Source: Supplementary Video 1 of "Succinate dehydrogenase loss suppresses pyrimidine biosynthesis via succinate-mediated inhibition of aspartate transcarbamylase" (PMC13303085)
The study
The authors use a genetically encoded aspartate biosensor and live-cell imaging to follow aspartate levels and cell proliferation together in cultured human cancer cells, with and without treatments that limit aspartate.

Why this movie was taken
It is the unperturbed control. Clonal 143B osteosarcoma cells were seeded on multi-well plates, acclimated for 24 h, and given vehicle (DMSO) in DMEM without pyruvate. Green is jAspSnFR3, a circularly permuted GFP sensor that brightens when it binds aspartate and reports relative cytosolic aspartate; red is a nuclear-localized mRuby2 (NucRFP), used to count nuclei and to normalize the green signal per well. Single panel, green and red overlaid, taken in an Incucyte about every 3 h; the printed clock runs from 0d 0h 0m to 3d 1h 50m. Scale bar 200 µm; field 0.88 x 0.65 mm. The file's own caption gives no condition; this is taken from the text citing it.

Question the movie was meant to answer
How do the aspartate sensor signal and the number of cells behave over about three days without any perturbation?

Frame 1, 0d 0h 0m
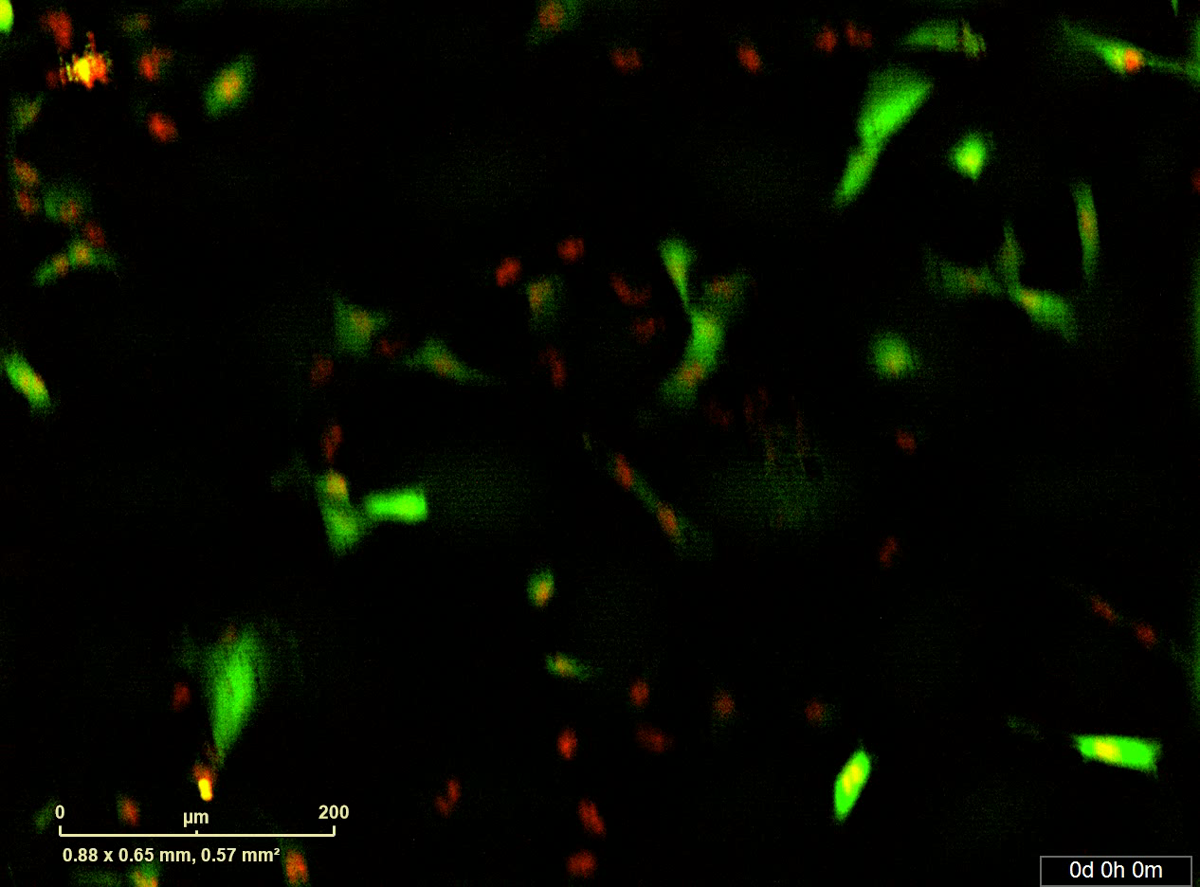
These 143B osteosarcoma cells must make most of the aspartate they need to grow, since standard DMEM contains none and most cells import it poorly (PMC10027318). From other work, mitochondria oxidize carbon, largely from glutamine, to oxaloacetate, GOT2 transaminates it to aspartate, and a carrier exports this to the cytosol for protein, asparagine, purine and pyrimidine synthesis. The oxidation needs NAD+, regenerated chiefly by respiration. Without pyruvate, cells lose an alternative electron acceptor, so aspartate supply leans on the respiratory chain; rotenone blocks 143B growth in such medium (PMC10027318). Here nothing blocks that chain, and the movie asks whether cytosolic aspartate holds up as cells multiply and draw on it.

At the start the culture is sparse, with roughly 65 to 75 NucRFP nuclei and ample open substrate. Many cells are attached and stretched into spindles or wedges, as expected after 24 h of acclimation, and some nuclei lie in close pairs, possibly recent sisters. jAspSnFR3 fills some cell bodies brightly while many nuclei have little visible sensor around them. Even in a clonal line, that spread probably reflects uneven sensor expression and cell thickness as much as aspartate, so dim cells cannot be called aspartate-poor. The useful readout is the well-wide sensor signal normalized to NucRFP, followed over time.

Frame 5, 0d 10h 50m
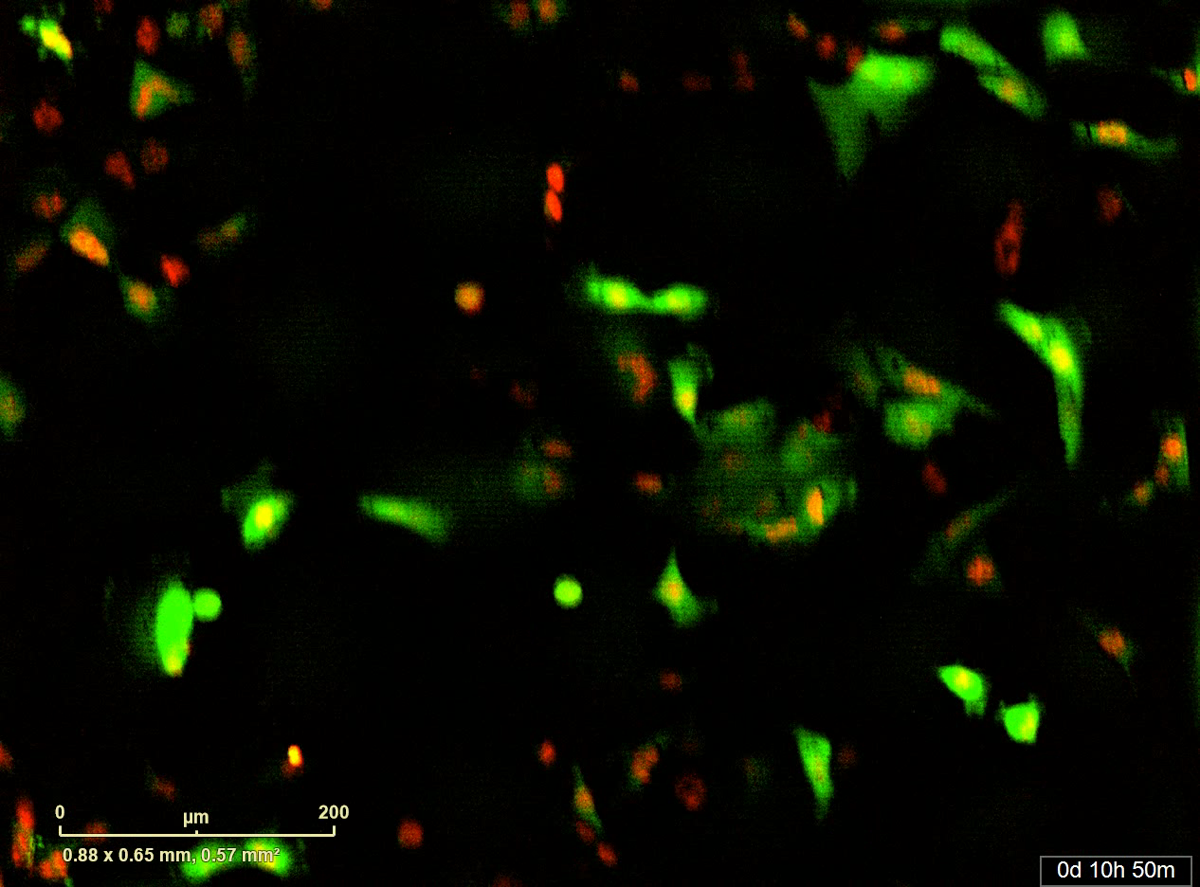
The cells are cycling and crawling while their cytosolic aspartate sensor stays lit, so supply appears to be keeping up with early growth. One division can be followed: a cell rounds up with intense, compact NucRFP signal at 7h 50m, and by 10h 50m two closely stacked nuclei lie in its place. Other rounded cells and a jAspSnFR3-bright pair still joined at a narrow waist are probably also in or just past mitosis, though rounding alone could mean detachment. I count roughly 100 to 115 nuclei, up from about 70; migration across the field edge accounts for some of that rise.

Cells reposition and reshape between successive frames, and a loose group gathers near the middle. This motility probably comes from actin-driven protrusion on open substrate.

The sensor shows no general fading, and its total relative to the number of nuclei is unchanged from the start. Rounded cells look brighter at least partly because they are thicker, so their glow is not evidence of an aspartate rise at mitosis.

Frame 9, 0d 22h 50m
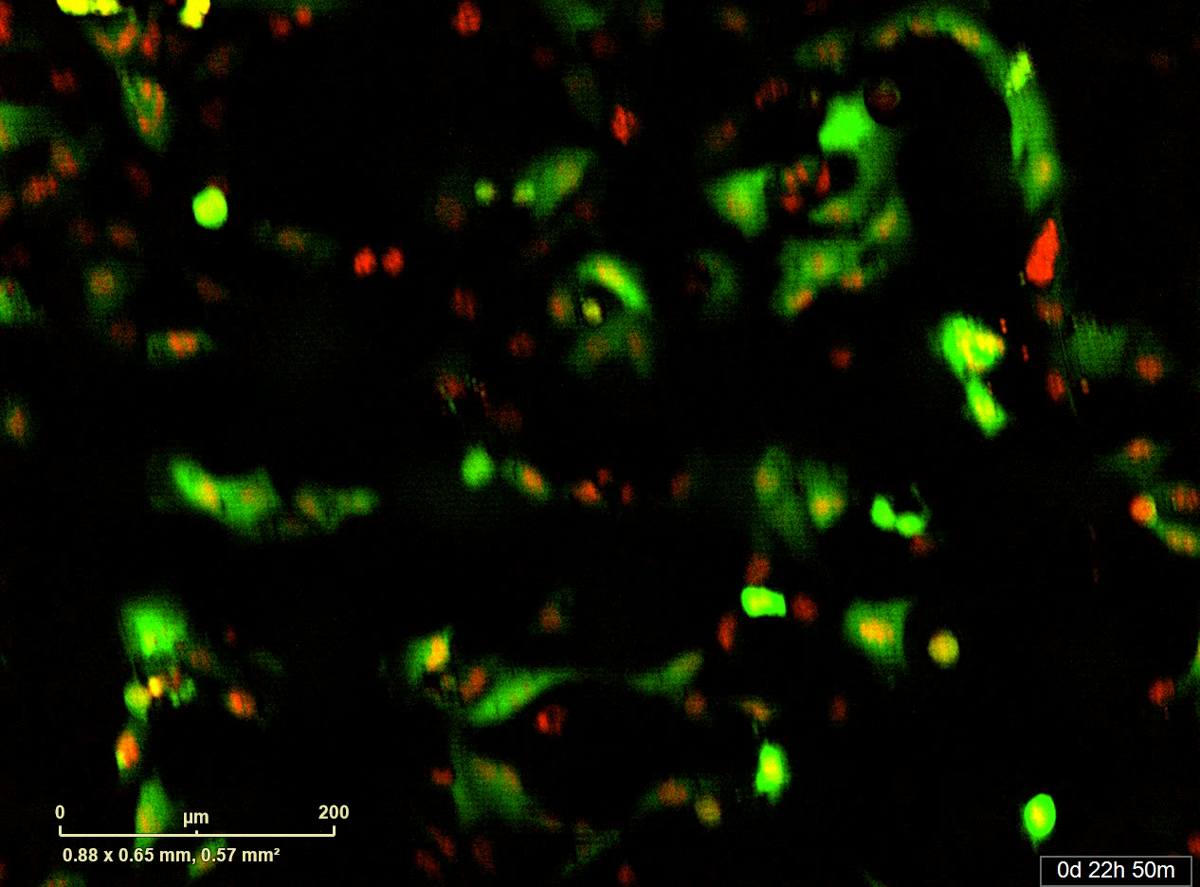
The culture has gone through one population doubling, and its cytosolic aspartate signal has largely held. I count about 145 to 165 NucRFP nuclei, against 65 to 75 at the start, a doubling time near 22 h, with migration across the edges still blurring the figure. The stacked sister nuclei noted earlier separate by 16h 50m, and another close, compact pair at 22h 50m, where one condensed nucleus lay nearby at 19h 50m, is probably a new division.

jAspSnFR3 remains bright in many cells, and the total relative to nuclei is within about 10% of the start. One doubling would halve any fixed aspartate store per cell, even before biosynthesis drew on it, so synthesis is probably tracking demand, though sensor expression also shapes brightness.

Growth is probably not free of loss: a swollen, sensor-bright cell at lower left rounds into a sphere by 13h 50m and breaks into lumps by 16h 50m, as a dying cell would. A broad sensor-filled cell lies there at 22h 50m with fragments beside it, so part of the original may have re-spread, or a neighbour may have moved in.

The cells keep migrating and touching, forming chains and an arc at upper right; the central group I described earlier proved transient and dispersed.

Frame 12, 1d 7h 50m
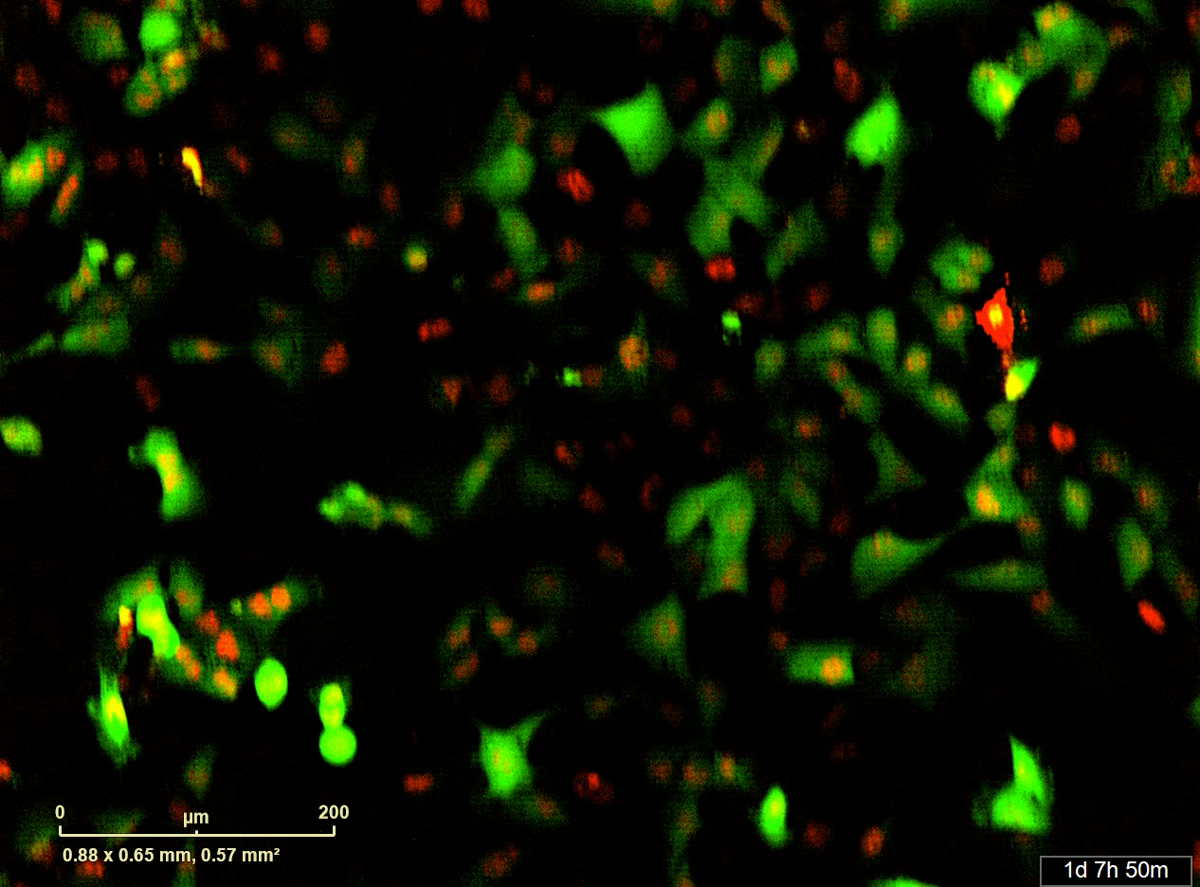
The 143B cells keep proliferating while cytosolic aspartate appears to hold, so supply still seems to match a growing demand. I count roughly 220 to 245 NucRFP nuclei, against about 150 nine hours earlier, and jAspSnFR3 remains visible across many cell bodies, including moderately lit cells now filling open substrate on the right. Intense two-lobed NucRFP bodies at upper center, one present since 1d 4h 50m, could be recent sisters, but many single nuclei also look split at this focus. Two rounded, touching sensor-bright cells at lower left may also be dividing or newly divided.

Migration spreads this growth: the arc and a chain that followed it loosen within hours, leaving a more even, still subconfluent layer.

Some cells are still lost. A ragged sensor-bright cell near the center is gone 3 h later and small bright fragments lie nearby, so it probably broke up. At right, NucRFP fills an irregular body with trailing fragments over two successive frames; this probably marks a damaged or dying cell, since reporter release in normal mitosis would usually be briefer.

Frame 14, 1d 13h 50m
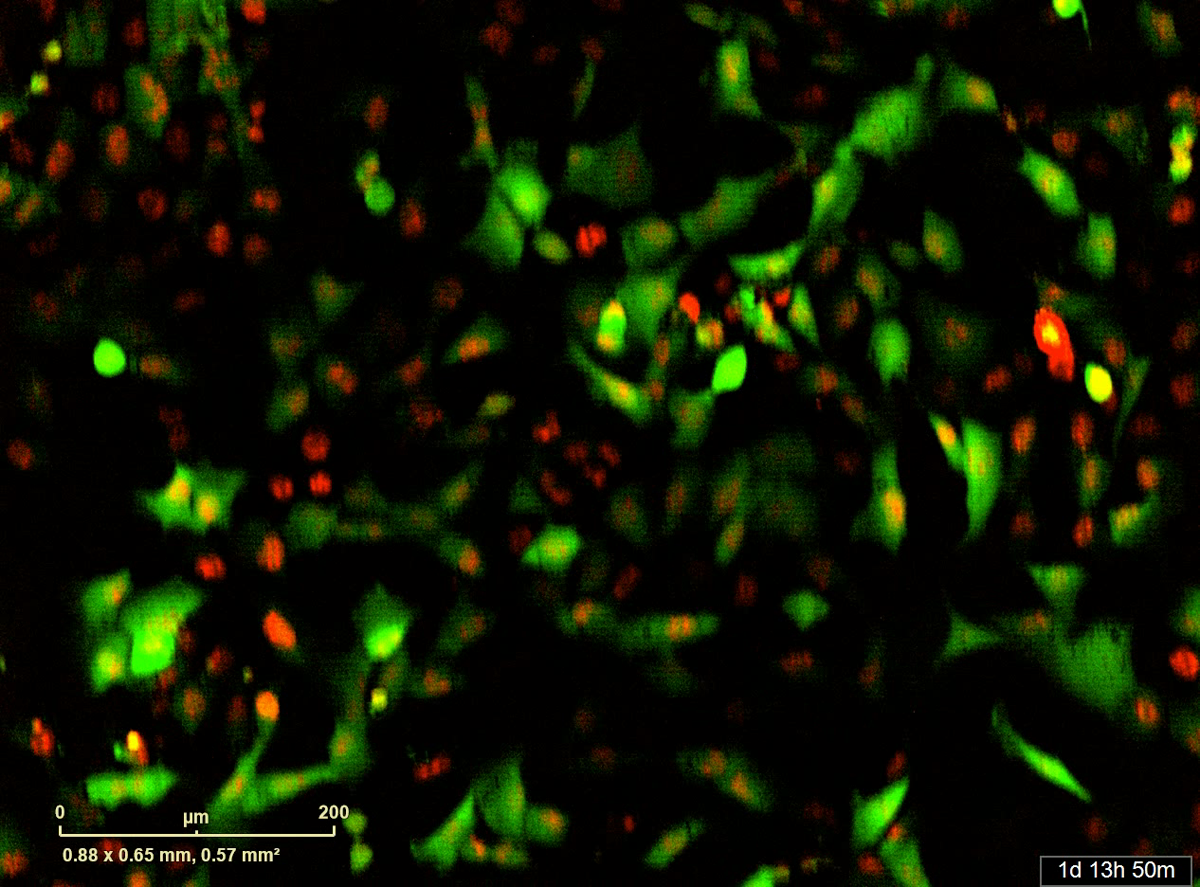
The 143B population keeps dividing without a collapse in its cytosolic aspartate signal: I count roughly 245 to 280 NucRFP nuclei, and jAspSnFR3 still fills many spread cell bodies. Sensor relative to nuclei is about a quarter below the start, a modest drift that uneven expression could produce.

The sensor-bright star-shaped cell at lower center rounds into a smooth sphere at 1d 10h 50m, and two spread, sensor-bright cells occupy its place by 1d 13h 50m. This is probably one full division, with actomyosin rounding the cell and the daughters re-adhering within about 6 h. The touching rounded pair at lower left is likewise gone by 1d 10h 50m, with two flattened cells at its site, as expected of new sisters. Both proposed daughters staying lit fits continued aspartate synthesis, though they also inherit the sensor.

Cells converge upper center into a crowded knot of compact nuclei and sensor-bright fragments, probably mixing live cells with debris. The irregular NucRFP body at right persists and becomes smoother, further weakening mitosis as its explanation; it remains probably damaged, but a living cell with mislocalized reporter is possible.

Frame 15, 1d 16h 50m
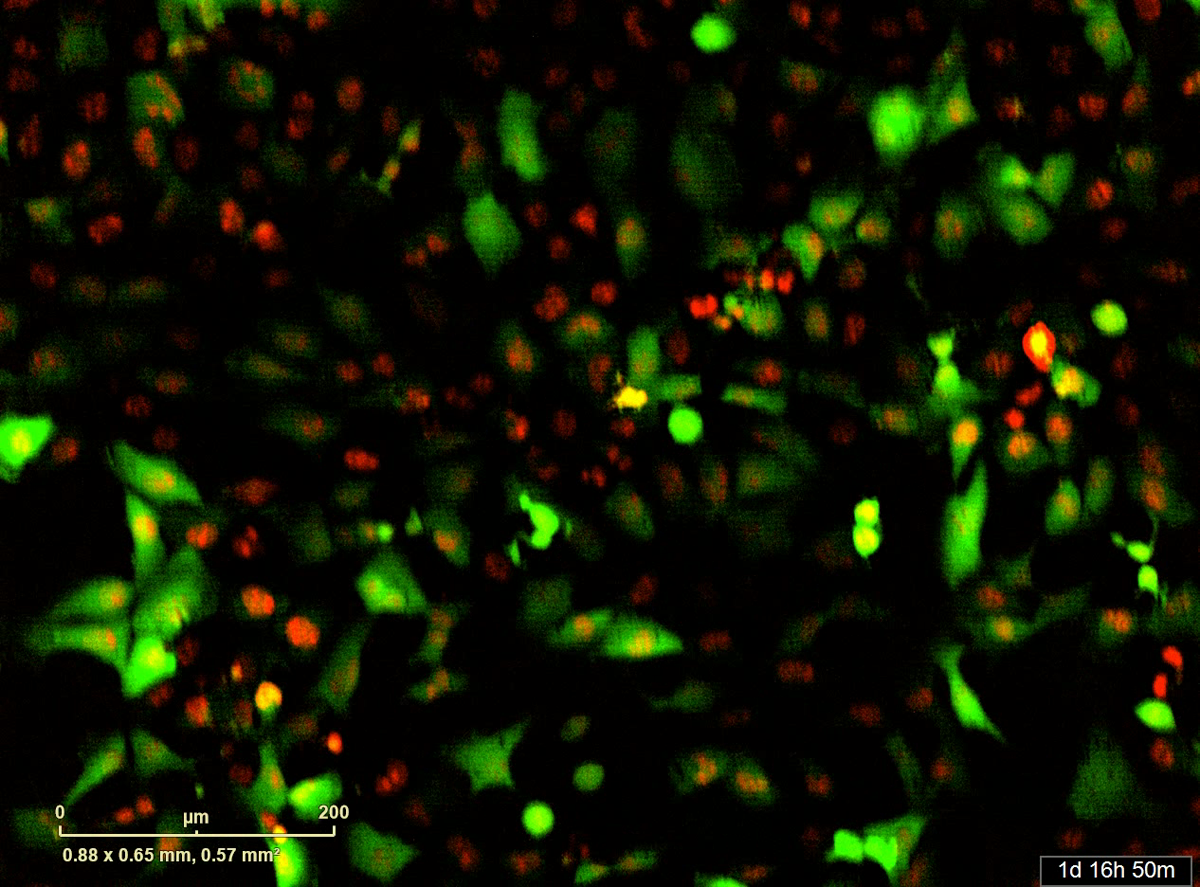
The 143B cells keep dividing while jAspSnFR3 stays bright across many spread cells, so aspartate supply still shows no obvious failure. I count roughly 280 to 320 NucRFP nuclei, a rise close to my counting error over 3 h. Nuclei without visible sensor now make up nearly half, while the lit cells are as bright as before. Right of center, a tight pair of rounded, sensor-bright lobes, each holding NucRFP, is probably two daughters late in cytokinesis; a spindle-shaped cell with one nucleus lay close by at 1d 13h 50m and may be their mother. Both lobes are thick, so their brightness does not imply an aspartate rise.

Cell loss accompanies this growth. Near the center, a spread sensor-bright cell seems to give way to ragged lobes and fragments, probably by blebbing death, and a beaded remnant appears at far right. Scattered losses in a still-expanding culture look like background turnover rather than population-wide starvation.

The irregular NucRFP body contracts into a compact rim around a core bright in both reporters, which fits a rounded damaged cell but does not exclude reporter mislocalization.

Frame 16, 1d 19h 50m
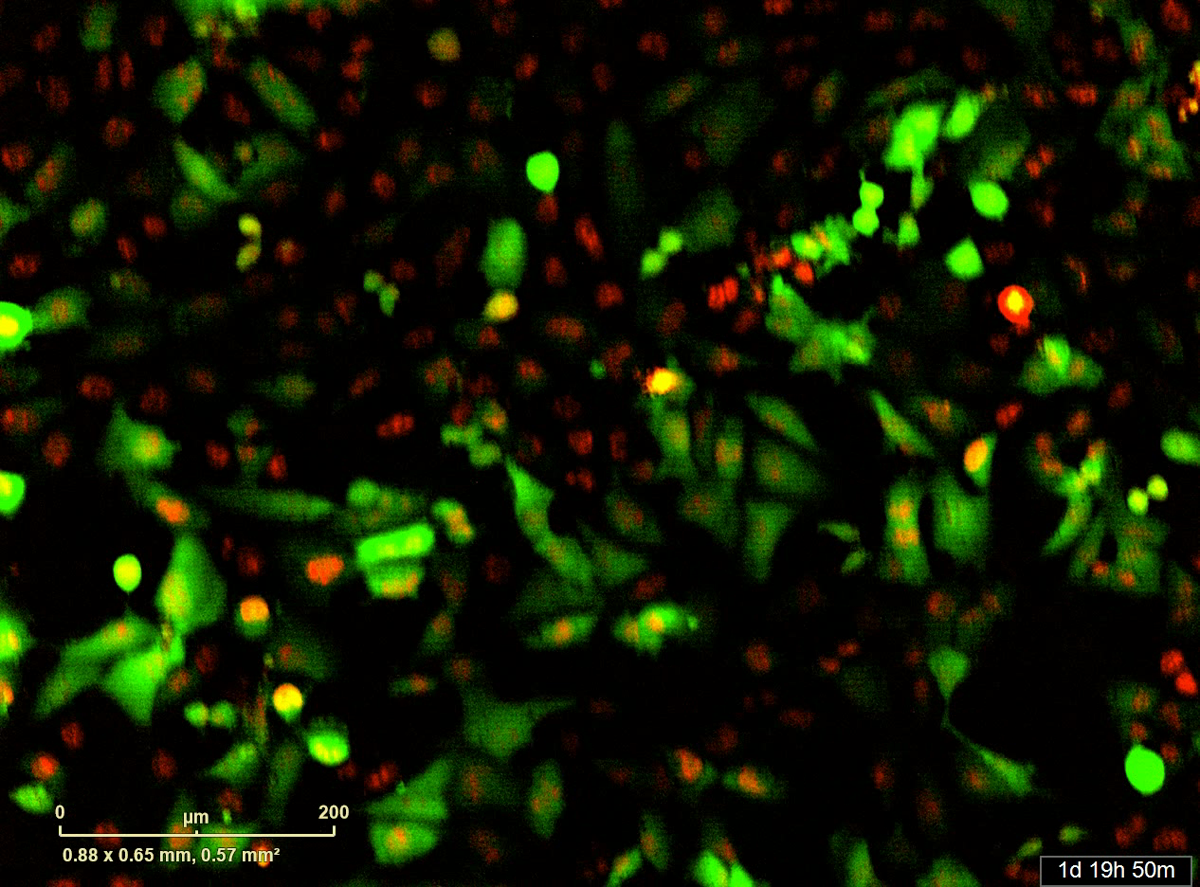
The 143B cells are dividing in several places at once while jAspSnFR3 stays bright, so aspartate supply still seems to match demand. I count roughly 340 to 380 NucRFP nuclei. Right of center, close to where the tight pair of lobes stood, two NucRFP nuclei now sit stacked within one flattened, sensor-filled outline, so the daughters have probably re-spread in contact. At lower left, two small, touching, sensor-lit lobes could be new daughters, though bodies this small could also be dying fragments. At lower right, two sensor-filled bodies joined by a long thread lie near a single stretched cell seen 3 h earlier, either daughters crawling apart on a midbody bridge or one cell pulled thin.

The bright lower-left cluster loosens, and an oval cell above it keeps only a fine tether, probably a retraction fibre left by rounding. Its brightness partly reflects thickness.

At upper right, rounded and beaded sensor-bright bodies now form a chain, probably mixing mitotic and dying cells. The rimmed NucRFP body persists, fitting a damaged cell, not mitosis.

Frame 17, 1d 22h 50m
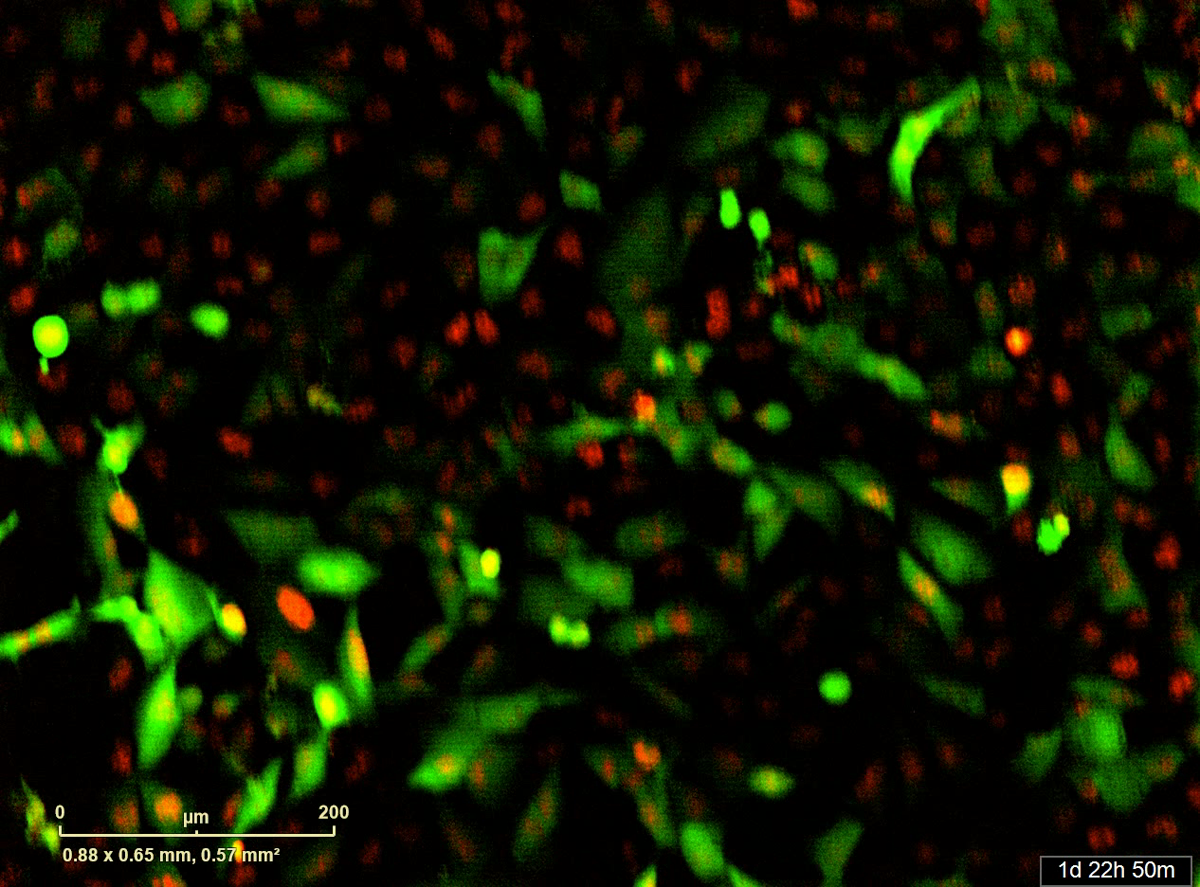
Many 143B cells have re-spread after rounding, and their cytosolic aspartate signal persists, so supply still appears to keep pace with growth. I count roughly 350 to 400 NucRFP nuclei, a rise within my counting error. The sensor-bright sphere at lower right is gone and a group of flatter, moderately lit cells lies there, probably including its daughters, though detachment or migration is possible. Fewer intensely bright spheres remain overall; flattening thins the light path, so this dimming need not mean less aspartate. New touching doublets at upper left and lower center are probably recent divisions.

At upper right, the bright chain has broken up, leaving an elongated, polarized cell and two small beads. Some members may have re-spread, while others may have died or detached. The stretched thread at lower right is no longer visible, leaving its origin unresolved.

The rimmed NucRFP body seems to have shrunk to a compact bright spot without its rim, which favors a dying cell.

